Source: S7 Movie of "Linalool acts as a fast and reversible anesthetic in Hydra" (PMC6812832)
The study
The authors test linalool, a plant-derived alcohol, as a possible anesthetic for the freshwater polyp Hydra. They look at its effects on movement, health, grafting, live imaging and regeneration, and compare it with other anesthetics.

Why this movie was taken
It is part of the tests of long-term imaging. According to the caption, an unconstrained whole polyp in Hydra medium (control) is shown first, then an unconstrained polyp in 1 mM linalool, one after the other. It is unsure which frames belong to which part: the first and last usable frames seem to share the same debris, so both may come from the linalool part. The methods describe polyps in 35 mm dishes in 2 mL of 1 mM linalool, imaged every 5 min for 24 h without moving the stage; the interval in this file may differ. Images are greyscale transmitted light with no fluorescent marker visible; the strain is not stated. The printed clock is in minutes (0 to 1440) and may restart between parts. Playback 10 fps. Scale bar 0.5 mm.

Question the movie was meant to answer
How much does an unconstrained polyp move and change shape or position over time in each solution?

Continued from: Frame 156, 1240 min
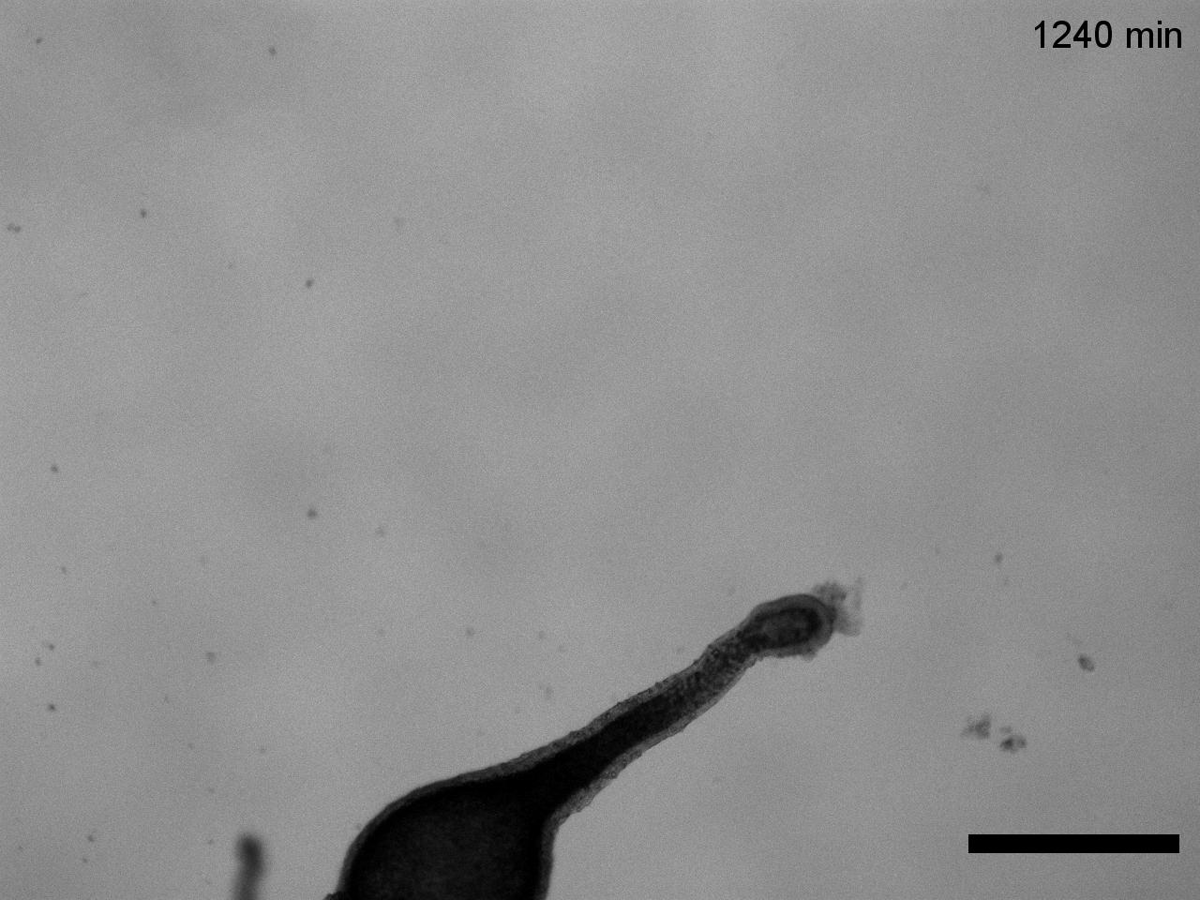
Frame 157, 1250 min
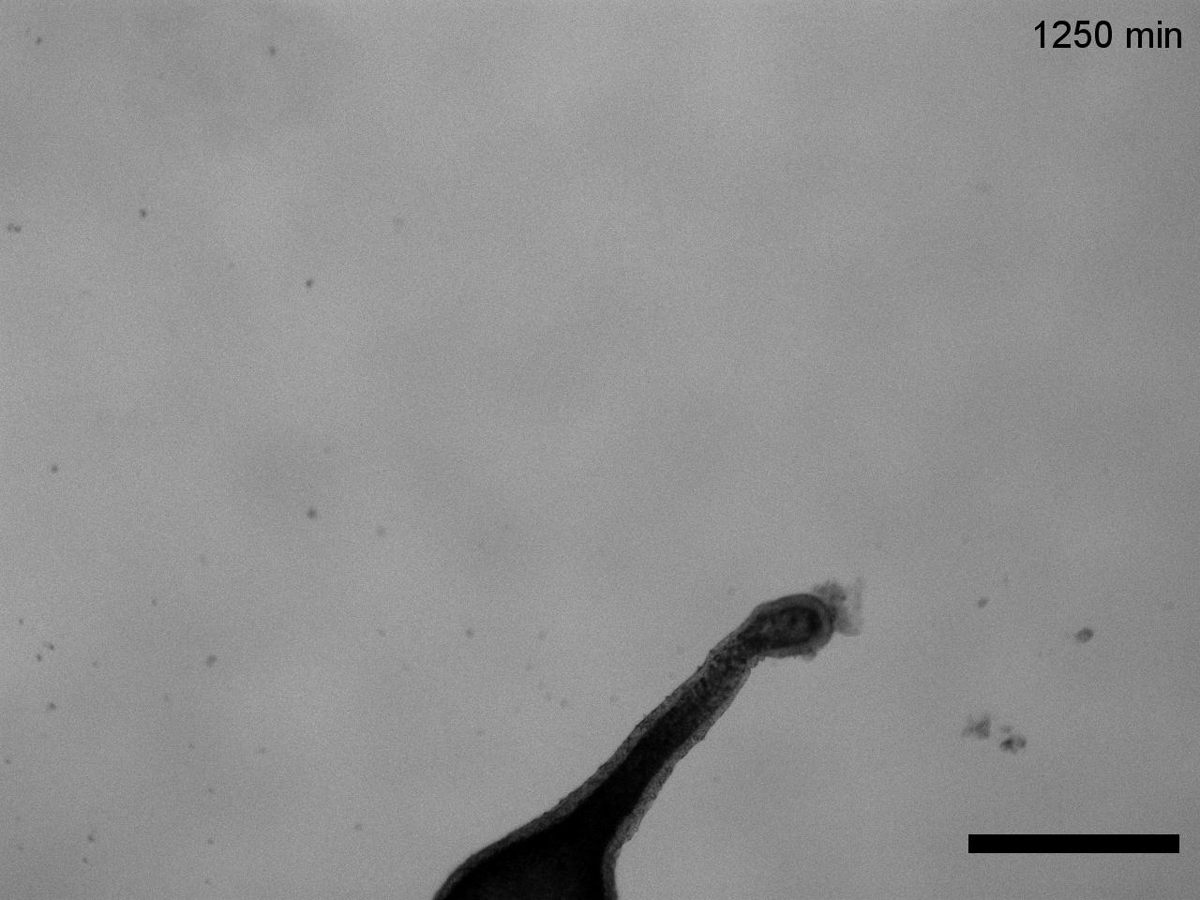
The polyp keeps turning in the same direction about its fixed basal disc. The stalk pivots another 15 degrees or so, at least as much as in the previous step, so the swing is not slowing. The stalk itself stays fairly straight and the bend just above the disc sharpens again, placing the hinge in the lowest stalk. Ectodermal fibres on the concave side there are probably still shortening as those opposite lengthen, and the body is carried along passively. The foot-to-joint distance barely changes, so this is one-sided bending rather than whole-stalk contraction, as before.

Two loose particles beyond the foot drift in roughly opposite directions, by about 0.1 mm, which fits local eddies, perhaps stirred by the polyp, better than one steady current pushing it.

The visible tentacle tip leaves view with the turning body. Since most of the bulge is hidden too, neither gut volume nor tentacle activity can now be judged. Linalool clearly does not keep this unconstrained polyp inside a fixed field.

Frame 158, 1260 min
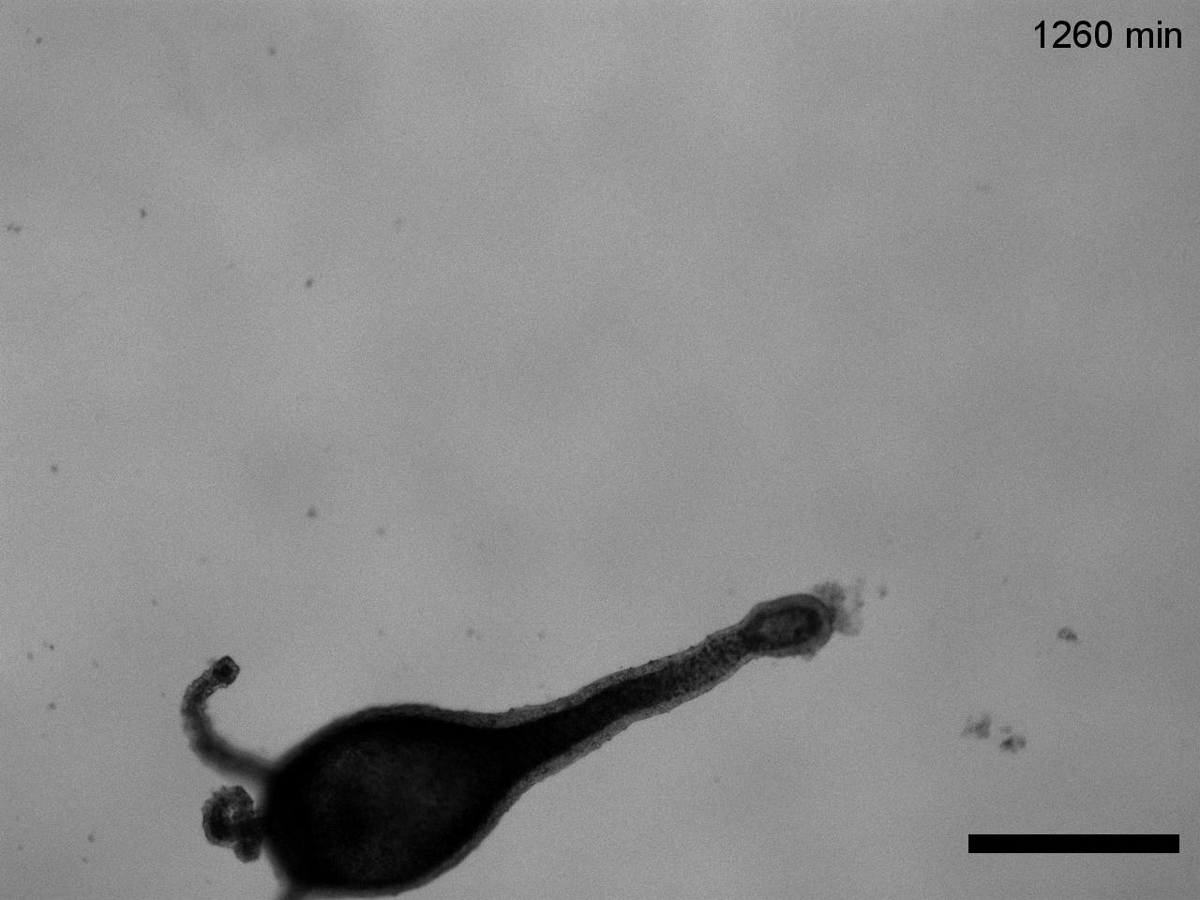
The polyp reverses its swing, undoing about as much rotation as the previous two steps together. Its stalk pivots back roughly 25 degrees within 10 minutes on the same basal disc, and the bend above the disc relaxes until stalk and body lie nearly in line. The ectodermal fibres there have probably eased on the formerly concave side while the opposite side tightened; local flow could help, although a loose particle beyond the foot moves less than 0.1 mm.

With the head back in view, the column measures about 1.4 mm, against 1.6 mm when last measured. The foot-to-joint distance is not reduced, so the upper body has shortened into a pear shape, still about 0.45 mm wide. Lengthwise ectodermal tension there, perhaps with some fluid loss, could explain this, but a tilt could foreshorten it. The swing therefore did not stay pure bending.

One tentacle reaches out in a hook while another is tightly curled, so local muscle tone persists. The shortening is small beside the control polyp's collapse into a ball, as expected if linalool suppresses coordinated contraction.

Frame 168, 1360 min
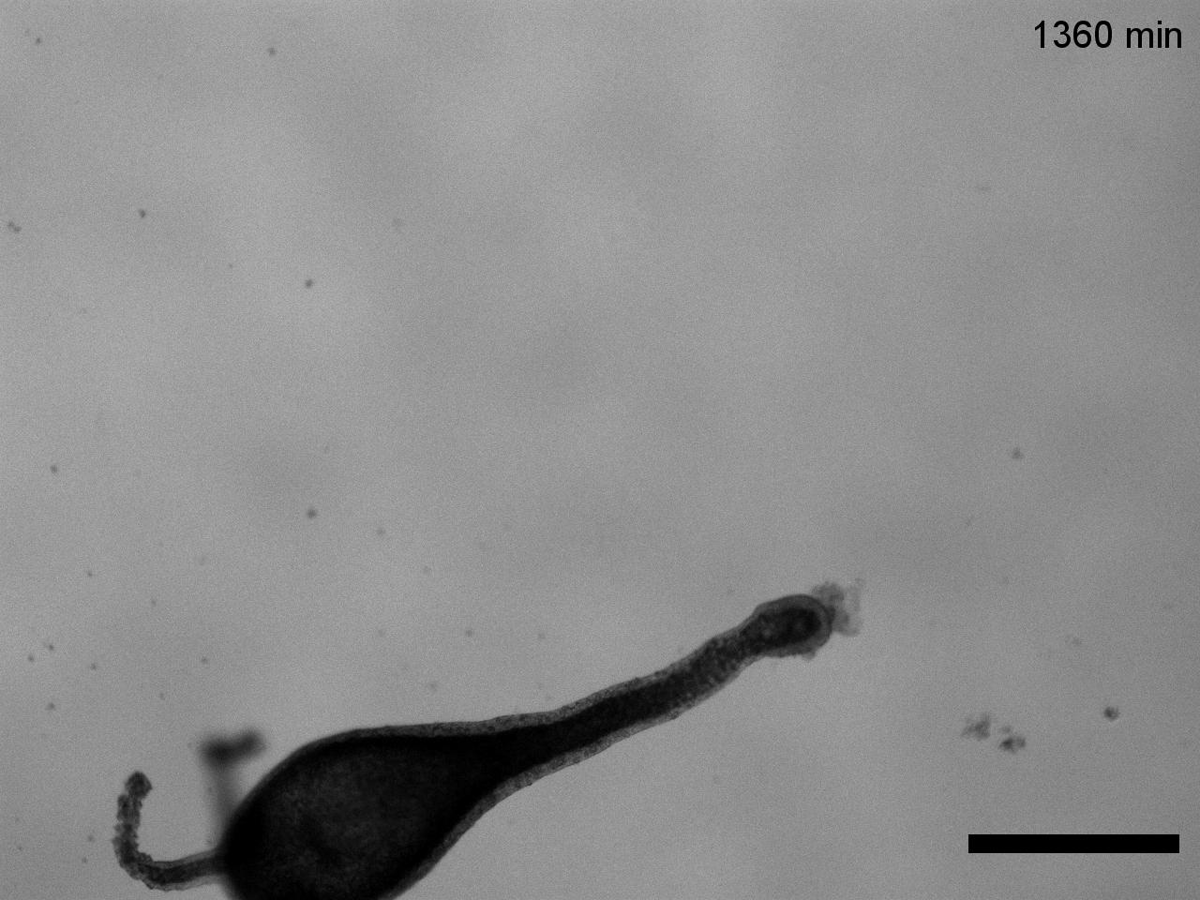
The polyp calms down and slowly regains length on its fixed basal disc. Its column lengthens from about 1.4 mm to 1.55 mm by 1360 min, while the upper body stays roughly 0.41 to 0.45 mm wide and its taper becomes longer. Lengthwise ectodermal tension is probably easing, letting ring-fibre tone and gut fluid extend the body. Recovery without slimming makes the fluid loss I suggested at 1260 min unnecessary; temporary contraction or tilt explains that shortening better.

The large swings give way to bends of about 15 degrees. A shallow S-curve forms in the stalk by 1310. The joint then bends by 1330, and body and stalk realign by 1360, so one-sided ectodermal pull probably persists at lower strength, though weak flow could add to it.

The curled tentacle alternates between loop and stub. After 1340 a blurred tentacle appears behind the head, suggesting a roll that leaves tentacle identities uncertain. This quieter spell, close to what an anesthetic should give, lasts about 100 minutes; the control polyp showed no comparable pause in its 85 minutes in view.

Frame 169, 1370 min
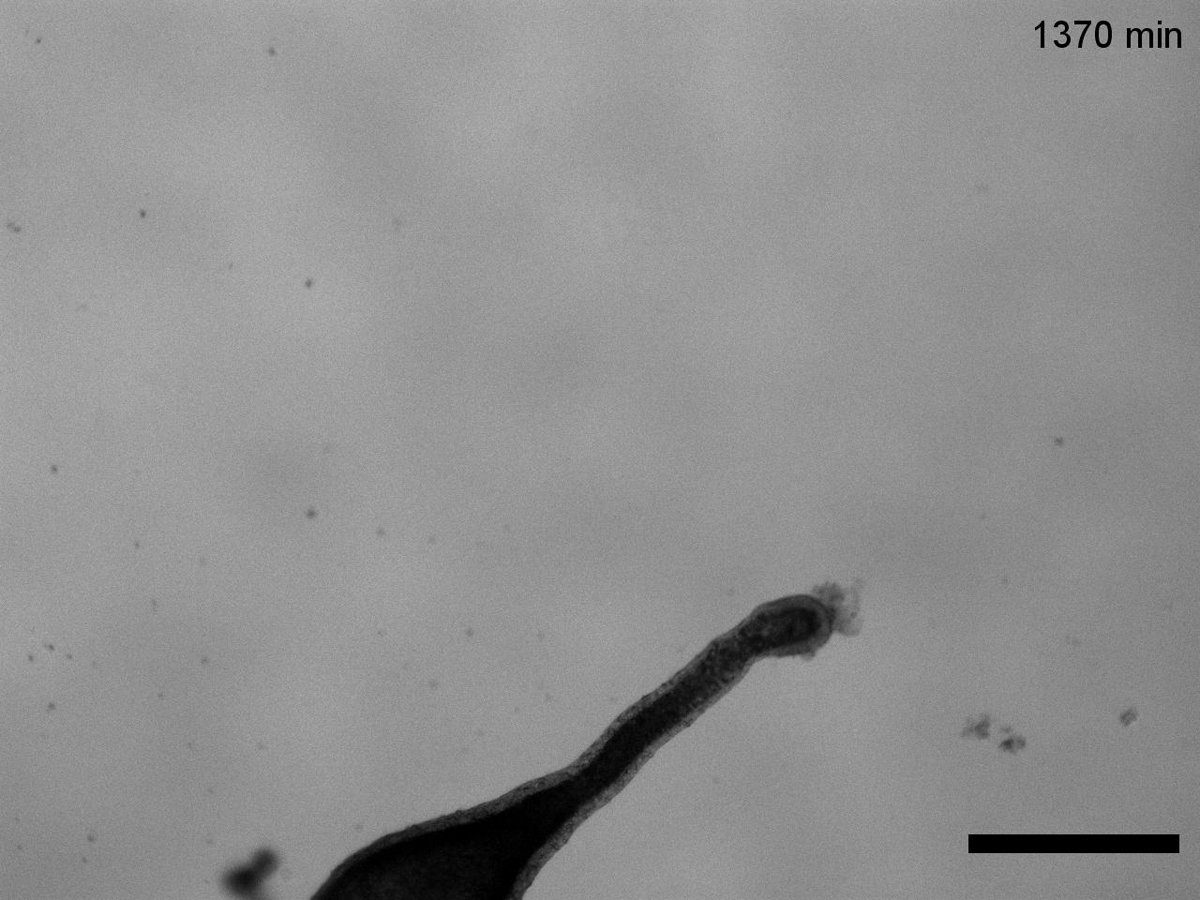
The polyp breaks its quieter spell with another swing about its fixed basal disc. Within 10 minutes the stalk pivots roughly 10 to 15 degrees, about as much as the bends it made over the previous 100 minutes, carrying the head out of view. As in the 1230 to 1250 min swing, the hinge lies just above the disc, where the curve sharpens. Ectodermal fibres on the concave side there are probably shortening while those opposite lengthen. A weaker opposite curve at the joint leaves a clearer S-shape, so the upper stalk is probably not purely passive.

The foot-to-joint distance barely changes, which favours one-sided bending over shortening of the stalk. The blurred tentacle moves about 0.3 mm, largely with the body. Two loose particles drift less, by about 0.1 mm or under; weak flow may help but need not drive the swing. Gut volume and column length cannot be judged. Linalool thus allows quiet spells but does not guarantee them.

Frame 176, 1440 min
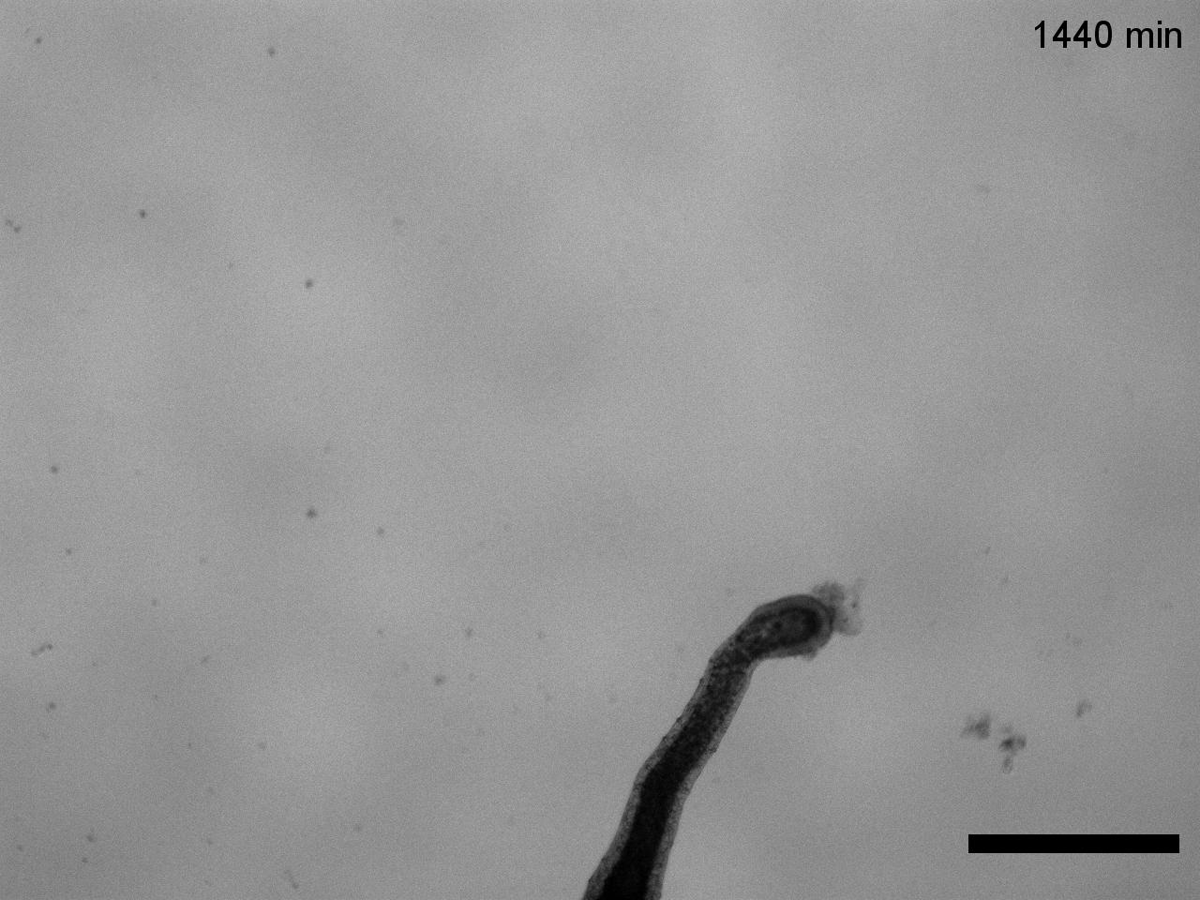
The polyp ends this 24-hour stretch still swinging on the same basal disc. Until 1410 min the stalk wavers by only a few degrees while the opposite curve at the joint eases, so the S-shape fades. The stalk then pivots over 20 degrees further in the direction of the 1370 min swing. The sharpest bend is again just above the disc, where ectodermal fibres are probably shortening on the concave side and yielding opposite. Small loose particles drift, so weak flow may contribute.

The blurred tentacle changes shape by 1390 and 1410 while the stalk barely turns, which fits local muscle tone, or a roll of the head. Gut volume cannot be judged because the upper body leaves view.

Across 24 hours in linalool the polyp bent, filled, partly emptied and lengthened without visible detachment or contraction into a ball. The control in medium balled up within 5 minutes, swept all around its foothold and was gone by 90 minutes. In this pair of animals, linalool therefore goes with lost full contractions and no relocation, while slow one-sided bending survives.

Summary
A *Hydra* polyp is a fluid-filled tube whose epithelial cells are also its muscle. Lengthwise ectodermal fibres shorten and bend it, endodermal ring fibres help lengthen it, and the basal disc glues it down. The control polyp, in medium, alternates within 5-minute steps between over 2 mm long and a ball about 0.5 mm across, points to every side of its foothold, and is gone by 90 min. The polyp in 1 mM linalool stays on one foothold for 24 hours. It starts extended and looped, with long tentacles, and shortens from roughly 3 to 2 mm by 110 min, while its tentacles become short and curled. Its upper body inflates from about 0.4 to nearly 0.7 mm wide by 480 min, probably through gut filling. Between 610 and 660 min it narrows to about 0.48 mm, probably by expelling fluid through the mouth, which is not seen. The column, down to about 1.2 mm, re-extends to about 1.75 mm by 950 min. From then on the polyp mostly swings, hinging at the body-stalk joint or just above the foot, with mild rounding around 1100 min and quieter behaviour from 1260 to 1360 min. It is still bending at 1440 min.

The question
The movie answers it for one polyp per solution. In medium, the polyp contracts, re-extends and turns, often by tens of degrees in 5 min, then leaves the field, probably by detaching, between 85 and 90 min. In linalool there is no visible detachment or contraction into a ball, and the body stays within an arc of roughly 90 degrees. It is not still, however: column length ranges from about 3 to 1.2 mm, single 10-minute intervals carry the head up to 0.7 mm where it can be followed (940 to 950, 990 to 1000 min), and the head repeatedly leaves view (480, 1240, 1440 min). Linalool thus dampens large, coordinated movements and keeps the polyp near one place, but does not immobilise it. Limits: the control was sampled every 5 min for 100 min and the linalool polyp every 10 min for 24 h, so brief contractions could be missed, although none shows in 145 linalool frames.

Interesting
1. The upper body swells over hours, narrows within about an hour, then partly rounds out again. Nerve-free polyps, which hardly contract, also become distended because their mouths stay closed (PMC10942621), and contractions are thought to help remove excess water (PMC7452734). Linalool may therefore produce a slow fill-and-expel cycle by suppressing contractions and mouth opening. I am moderately sure that fluid leaves, less sure of the cause. Raising medium osmolarity should slow filling; mouth imaging with a gut-injected dye would show the exit.

2. The bending hinge shifts between the body-stalk joint (950 to 990 min) and the lowest stalk (1230 to 1250, 1370 to 1440 min). One-sided ectodermal activity may move along the stalk. In the study's pinch test (S8 Movie), linalool leaves local calcium responses but no whole-column response, so local bending surviving without full contraction is plausible. I am fairly sure of the shift, less sure it is active, since loose particles also drift and weak flow may help. Calcium imaging of ectodermal muscle with tracer beads, including in nerve-free polyps, would test this.

3. In linalool the basal disc holds for 24 hours while the tentacles stay short and curled after the start; the control leaves within 90 minutes. Relocation may be suppressed while adhesion and local bending persist. I am unsure, because one resting polyp could also stay put. Equal-length controls, several doses, washout and faster imaging would separate these.

